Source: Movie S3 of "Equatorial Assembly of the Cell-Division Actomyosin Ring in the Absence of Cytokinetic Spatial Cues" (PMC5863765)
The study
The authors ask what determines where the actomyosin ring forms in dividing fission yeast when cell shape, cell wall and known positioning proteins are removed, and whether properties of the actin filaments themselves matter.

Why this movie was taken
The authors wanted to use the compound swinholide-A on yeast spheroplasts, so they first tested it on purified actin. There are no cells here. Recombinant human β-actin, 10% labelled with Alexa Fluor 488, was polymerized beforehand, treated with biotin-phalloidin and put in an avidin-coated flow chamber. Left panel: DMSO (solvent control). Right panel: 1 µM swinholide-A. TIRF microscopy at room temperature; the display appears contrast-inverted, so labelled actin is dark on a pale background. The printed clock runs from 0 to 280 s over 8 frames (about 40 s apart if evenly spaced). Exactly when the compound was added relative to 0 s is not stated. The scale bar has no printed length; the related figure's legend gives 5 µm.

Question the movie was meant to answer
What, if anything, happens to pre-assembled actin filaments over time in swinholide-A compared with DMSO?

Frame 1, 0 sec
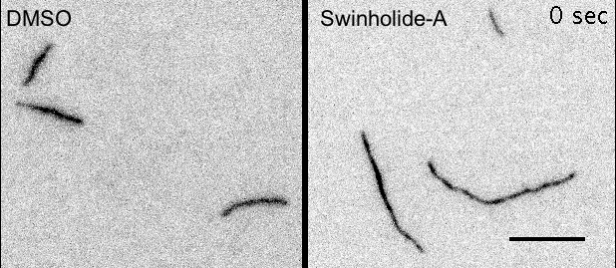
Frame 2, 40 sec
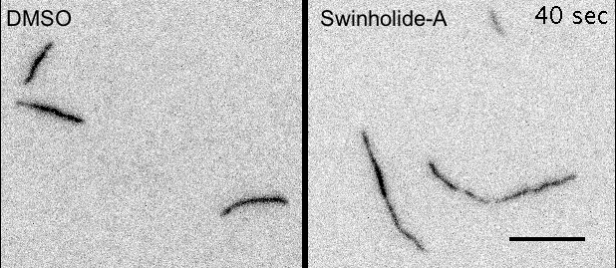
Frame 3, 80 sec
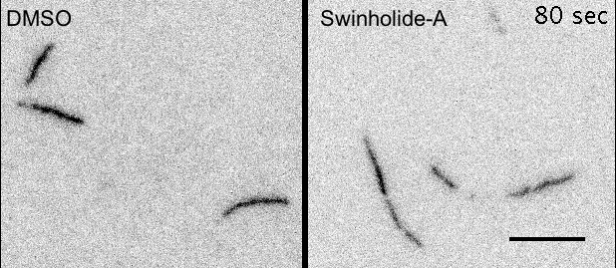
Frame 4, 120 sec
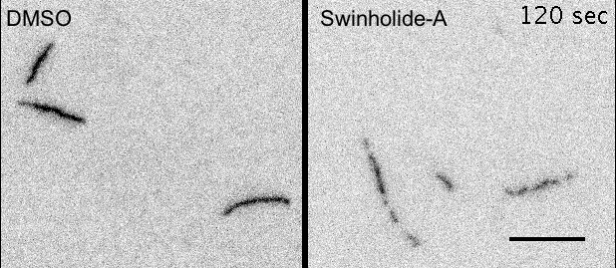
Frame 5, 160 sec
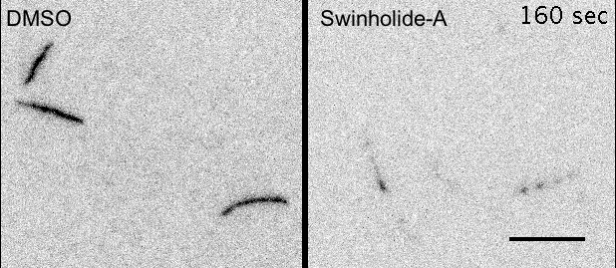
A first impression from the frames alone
Pieces seem to lose actin mainly from ends facing the same way along the filament. Seen: after the middle of the bent filament goes, the long arm's newly cut end recedes by about 1 µm (if the bar is 5 µm) by 80 s, while the short arm's newly cut end, across the same gap, stays near its place until 120 s. The short arm instead shrinks from its original outer end, and the long arm's outer end hardly moves until 120 s. From 120 to 160 s the long arm again loses its inner end, and the thick segment survives at the end facing away from its own outer tip. In the bent filament the receding ends all face one way. Known: a single actin filament is polar, so ends facing the same way have the same polarity, and a cut makes one barbed and one pointed end. Inference: besides severing, the drug may leave one end type losing subunits or short pieces faster, or protect the other. Against this, the neighbour retreats slightly at both ends by 80 s, the long arm's inner end shifts outward at 120 s, and chance, uneven tethering or flow peeling upstream ends could give the same pattern.

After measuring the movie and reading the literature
One-way shrinkage of drug-treated actin not established
Two pieces of one actin filament dissolving in the drug swinholide-A did lose more from ends facing the same way for part of the movie, but the piece between them and the neighbouring filament did not follow suit, so a rule based on filament direction is not shown.

The tests that would decide this claim, marked polarity, varied flow and faster frames, cannot be run: the movie has one bent filament, one neighbour and 40 s between frames.

Swinholide-A cuts actin filaments. The first reader noticed that pieces of the bent filament seemed to shrink from ends facing the same way, and asked whether one end of this polar polymer is more vulnerable.

Part of this is there. From 40 to 80 s the long arm lost 1.06 µm from its inner end and 0.07 µm from its outer end. From 80 to 120 s the short arm lost 0.66 µm from its outer end and 0.20 µm from its inner end. DMSO ends wander by 0.05-0.08 µm and sideways drift is mostly near 0.07 µm, so these are real.

As a rule it is not established. Up to 120 s the claimed end lost more in 3 of 7 fragment-intervals, all in the two arms; loss was about equal in 3, including both for the neighbour, and opposite in 1, the middle piece, which shrank to a speck by losing 1.19 µm from the other-facing end and 0.79 µm from the claimed one. This count treats a dim point at 3.90 µm at 40 s as a second cut, the reading kindest to the first reader. If it was still joined, the short arm's newly cut end retreated 2.38 µm, the wrong way, and the count is 2 of 6. From 120 to 160 s the answer depends on the threshold.

Patchy breakup describes the movie better. The middle dims and vanishes, holes open inside pieces, and at 160 s the long arm is a row of four spots. What is bright in one frame tends to remain in the next (rho 0.78-0.86, bent filament). Against a purely in-place account, a retreat model fits better for the short arm before 120 s and for the long arm and the neighbour at 40-80 s; later the two are equal or in-place loss is better. Loss at ends therefore occurs, but it could be subunits leaving or a severed end piece floating off. Thickness, tethering and flow are untested causes.

The source paper's Figure 3B plots total length for six bundles or filaments per treatment, with no analysis of ends or polarity. No other movie opened shows filament ends. A review says swinholide-A severs without capping; polarity-dependent severing is known for cofilin. Local retreats are real; the general direction is not shown, and the finding scores low.

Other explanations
1. One end type loses actin faster or the other is protected: about 8%. For: 3 of 7 fragment-intervals, all in the two arms of one filament, none of their four intervals opposite if the 40-s dip at 3.90 µm is a cut. Against: middle piece opposite (1 of 1), neighbour equal (2 of 2), long arm equal at 80→120 s; if the dip is not a cut, the short arm's inner end lost 2.38 µm. Polarity unmarked; bundles may be of mixed polarity. A review says swinholide-A severs without capping, which gives no support for a cap protecting one end.
2. Flow or peeling of upstream ends: about 6%. For: flow chamber; retreating ends of both arms face left in the image. Against: nothing decisive; flow direction and timing are not stated. Untested.
3. Focus, drift or bleaching as main cause: about 3%. Against: DMSO and background are stable and shifts are small. Bleach correction is stated for time-lapse images. Fading across threshold does produce part of the apparent retreat at 120→160 s.
4. Chance with few ends: compatible with the best explanation. Two arms choosing a direction at random would agree half the time (inference).
The remainder is for mixtures of these.

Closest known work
Nearest opened: PMC5863765, the source: same data, severing and total length loss; no end-by-end analysis. PMC2866467 (opened, passages): review; swinholide-A targets the barbed-end side and severs in vitro without capping; no single-filament end rates. What would be left as new is a direction to the loss, which this movie does not establish.
PMC8880164 (opened, passages): review; swinholide-A stabilizes an actin dimer at 1:2. PMC3131564 (opened, passages): dimerizes actin, disrupts cytoskeleton. PMC5772238 (opened, passages): cites Bubb et al. 1995 on dimer stabilization and severing; the original was not opened.
PMC7961102 (opened, passages): cofilin severs faster at the pointed-end side of its cluster; real polarity-dependent severing by a different agent.
PMC6876572, PMC10692737, PMC5505869 (not opened; abstracts): end-specific depolymerization with CAP and cofilin (first), CAP (second); ADF/cofilin-enhanced depolymerization (third).
No paper on end-specific loss in swinholide-A appeared in open-access searches; older paywalled work was out of reach.

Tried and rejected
Drift: too small. Threshold: eight levels from 12 to 45 for the bent filament, six for both filaments, five with segments listed; the 40→80 and 80→120 s values at thresholds 16-35 are stable except whether the 40-s dip at 3.90 µm counts as a cut. My first reading, that the short arm's 2.38-µm loss flatly contradicts the claim, was weakened by a check, which shows this possible second cut. Initial thickness as the sole predictor: holds for the neighbour (rho 0.64-0.86), poor for the bent filament (0.30-0.48), whose bright bend at 6.5 µm went first. In-place loss alone: rejected for the short arm before 120 s and long arm at 40→80 s. The top fragment dims and blurs as a whole by 80 s and gives no usable ends (by eye).

